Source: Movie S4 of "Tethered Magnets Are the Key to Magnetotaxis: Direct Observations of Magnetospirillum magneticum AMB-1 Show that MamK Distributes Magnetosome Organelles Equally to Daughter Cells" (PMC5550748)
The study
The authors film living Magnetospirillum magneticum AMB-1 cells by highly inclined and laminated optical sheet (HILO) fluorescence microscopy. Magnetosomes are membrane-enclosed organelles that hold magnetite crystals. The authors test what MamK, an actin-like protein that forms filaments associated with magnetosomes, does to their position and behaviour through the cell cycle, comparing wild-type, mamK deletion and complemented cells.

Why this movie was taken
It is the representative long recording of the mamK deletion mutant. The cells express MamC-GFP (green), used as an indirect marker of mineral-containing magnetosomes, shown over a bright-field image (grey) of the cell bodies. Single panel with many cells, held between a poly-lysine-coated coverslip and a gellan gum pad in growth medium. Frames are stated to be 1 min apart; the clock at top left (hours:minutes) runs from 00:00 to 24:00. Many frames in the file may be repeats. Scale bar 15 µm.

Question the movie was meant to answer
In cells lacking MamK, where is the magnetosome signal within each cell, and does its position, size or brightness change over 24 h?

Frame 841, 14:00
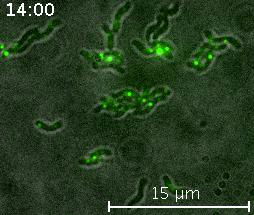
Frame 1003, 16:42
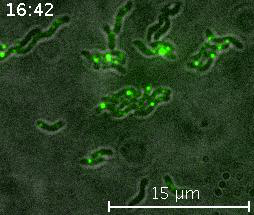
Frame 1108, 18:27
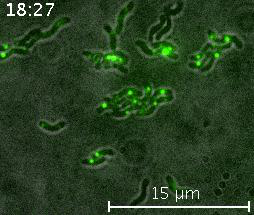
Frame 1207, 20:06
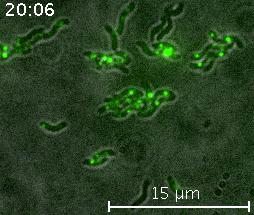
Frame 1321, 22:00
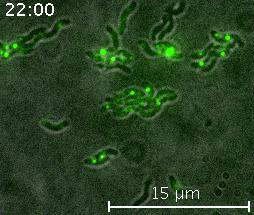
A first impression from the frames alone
A magnetosome group waits for hours, runs about 1 µm in minutes, and later reverses along the same path. Frames show: the focus runs outward about 0.7 µm at 14:00–14:06, makes only small excursions until 19:18, runs inward about 0.9 µm by 19:30, and is back at the margin by 21:42. Its neighbour barely moves, so stage drift does not explain it. Inference: long dwell and short run is not what simple free diffusion predicts. It fits caging (nucleoid or crowded cytoplasm) with rare escapes, a weak tether that lets go and rebinds, or two preferred sites in one cell. Background knowledge: large particles in bacterial cytoplasm can behave as if caged, and this can depend on metabolic activity. If real, MamK loss would expose two-state mobility rather than merely looser positioning.

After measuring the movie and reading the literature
A freed magnetosome cluster wanders within one cell
In a magnetic bacterium lacking the filament protein MamK, one cluster of magnetic organelles really does shift by nearly a micrometre within minutes, but it also wanders in between, so slow confined random motion is enough to explain most of it and a special 'wait, then run' state is not shown.

The tests that would settle the mechanism (nucleoid label, energy poison, double mutant, one-minute tracking of isolated cells) cannot be run here, and everything on mechanism rests on one focus.

When the actin-like protein MamK is missing, magnetosome clusters lose their anchor. The first reader saw one cluster wait for hours, run about a micrometre, and later run back, and proposed two-state mobility.

Both runs are real. The cluster moved 0.66 µm between frames 841 and 847, and 0.80-0.88 µm inward from frame 1159 to 1168-1174, while its neighbour moved less than 0.1 µm. Cell outlines shifted by 0.02 µm or less across each run, so stage drift and lateral sliding are excluded. Slow tilt of the cell is not.

The waiting is mostly an effect of sparse stills. Before 14:00 the cluster was roaming; it had reached the margin at frame 835 and returned by 838, with a fainter visit at 760. After 14:00 it jittered and crept outward as the cell tip emerged. From 847 to 1310, displacements above 0.6 µm in 15 min start in three separate places. The 'same path' is loose.

Two states are not needed for frames 847-1310. A one-state box of 1.2-1.5 µm reproduces the largest displacement (p=0.19), and positions form one population; a run of this size appears in a fifth of simulations, and a stay of 132 minutes in 40-53%. But the evidence is not all one way. Over 847-1441 a one-state Gaussian surrogate is marginally rejected (15-min kurtosis p=0.035), and over 511-1441 clearly (p=0.0025). Steps tend to reverse, and mobility differs up to fourfold between periods. Mild caging or changing cluster size and space could produce that.

Across the field, 13 of 40 mutant tracks move over 0.7 µm in 15 min against 6 of 75 in wild type, an uncorrected comparison that agrees with MamK's published role. The kurtosis test did not separate the strains, and the wait-then-run pattern was not tested elsewhere.

The source paper reports random movement in the mutant, with large foci slow. One of three ΔmamK MamC-GFP rows in its Fig. 1B shows a focus that sits nearly still and then steps. It gives no dwell or step statistics and concludes simple diffusion. Non-Gaussian subdiffusion of large particles is known in E. coli.

Conclusion: a real movement, already shown in kind by the source paper, and over-read as two-state. What is left is that this one cluster is slower and more confined than the published coefficients.

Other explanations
1. Caging by nucleoid or crowded cytoplasm with rare escapes, about 20%. FOR: anticorrelated steps, fast jitter, non-Gaussian pooled records and changing mobility. AGAINST: no two-site position histogram, several intermediate excursions, no excess of large displacements in 847-1310. Untested: no nucleoid label.
2. Weak tether that releases and rebinds, or two preferred sites, about 5%. FOR: neighbouring foci nearly immobile. AGAINST: no fixed site, the margin position creeps about 0.6 µm; unimodal positions. Untested: no MamK-like mutant.
3. Two clusters or cells exchanged at a crossing, about 5%. FOR: dense bundle, dim frames 835-844, faint residual light after 1168. AGAINST: reciprocal loss and gain of light at 1162→1168; the light record at 841-847 is less clear.
4. Out-of-plane tilt of the emerging tip, about 5%: not excluded. Stage drift and lateral slide across the runs: excluded (0.02 µm or less).
5. Directed transport: no evidence.

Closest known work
Nearest: PMC5550748 (source, opened): same strain, movie and behaviour; Fig. 1B already plots a pause and jump; read as simple diffusion, with no dwell or step test. Left as new: only that this one focus's MSD levels off and its effective D is lower than published.
PMC6200837 (opened, passages): E. coli GFP-µNS particles and loci show non-Gaussian subdiffusion; cites Parry 2014 (not opened) for a glass-like cytoplasm. Same physics as caging; different particles, much shorter times.
PMC5059902 (opened, passages): MSR-1 chain MSD in wild type and mamK D161A; late random chain displacement in a minority of D161A cells. Different species and mutant.
PMC9512821 (opened, passages): McaA/McaB set static or moving chains in AMB-1 by HILO; passages read do not analyse ΔmamK dwell or run.
PMC8146307 (abstract only): simulated confined cytoplasmic particles show non-Gaussian subdiffusion.

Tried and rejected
Kurtosis test on all automatic tracks: p<0.05 in 75% of 40 mutant AND 76% of 75 wild-type tracks. It therefore does not separate the strains (linking swaps and focus changes are likely causes) and is not used for or against caging. The automatic track of this focus (727-1273; kurtosis 2.6, p=0.83) is weak support only, because its identity before 847 is unsure. Positive control for that test: one simulated 0.9 µm escape and return was found with power 0.99, but with idealised jitter, so real power is probably lower. First linking followed dim maxima at 739, 757 and 835; corrected, although the 739 replacement is doubtful and the frame-760 visit is faint. First box test compared with a 300-min dwell (P=0.035); dropped because the observed dwell by the same rule is 132 min. Checked: no duplicates among kept frames, at most 6 saturated pixels in the bundle in sampled frames, outlines steady.

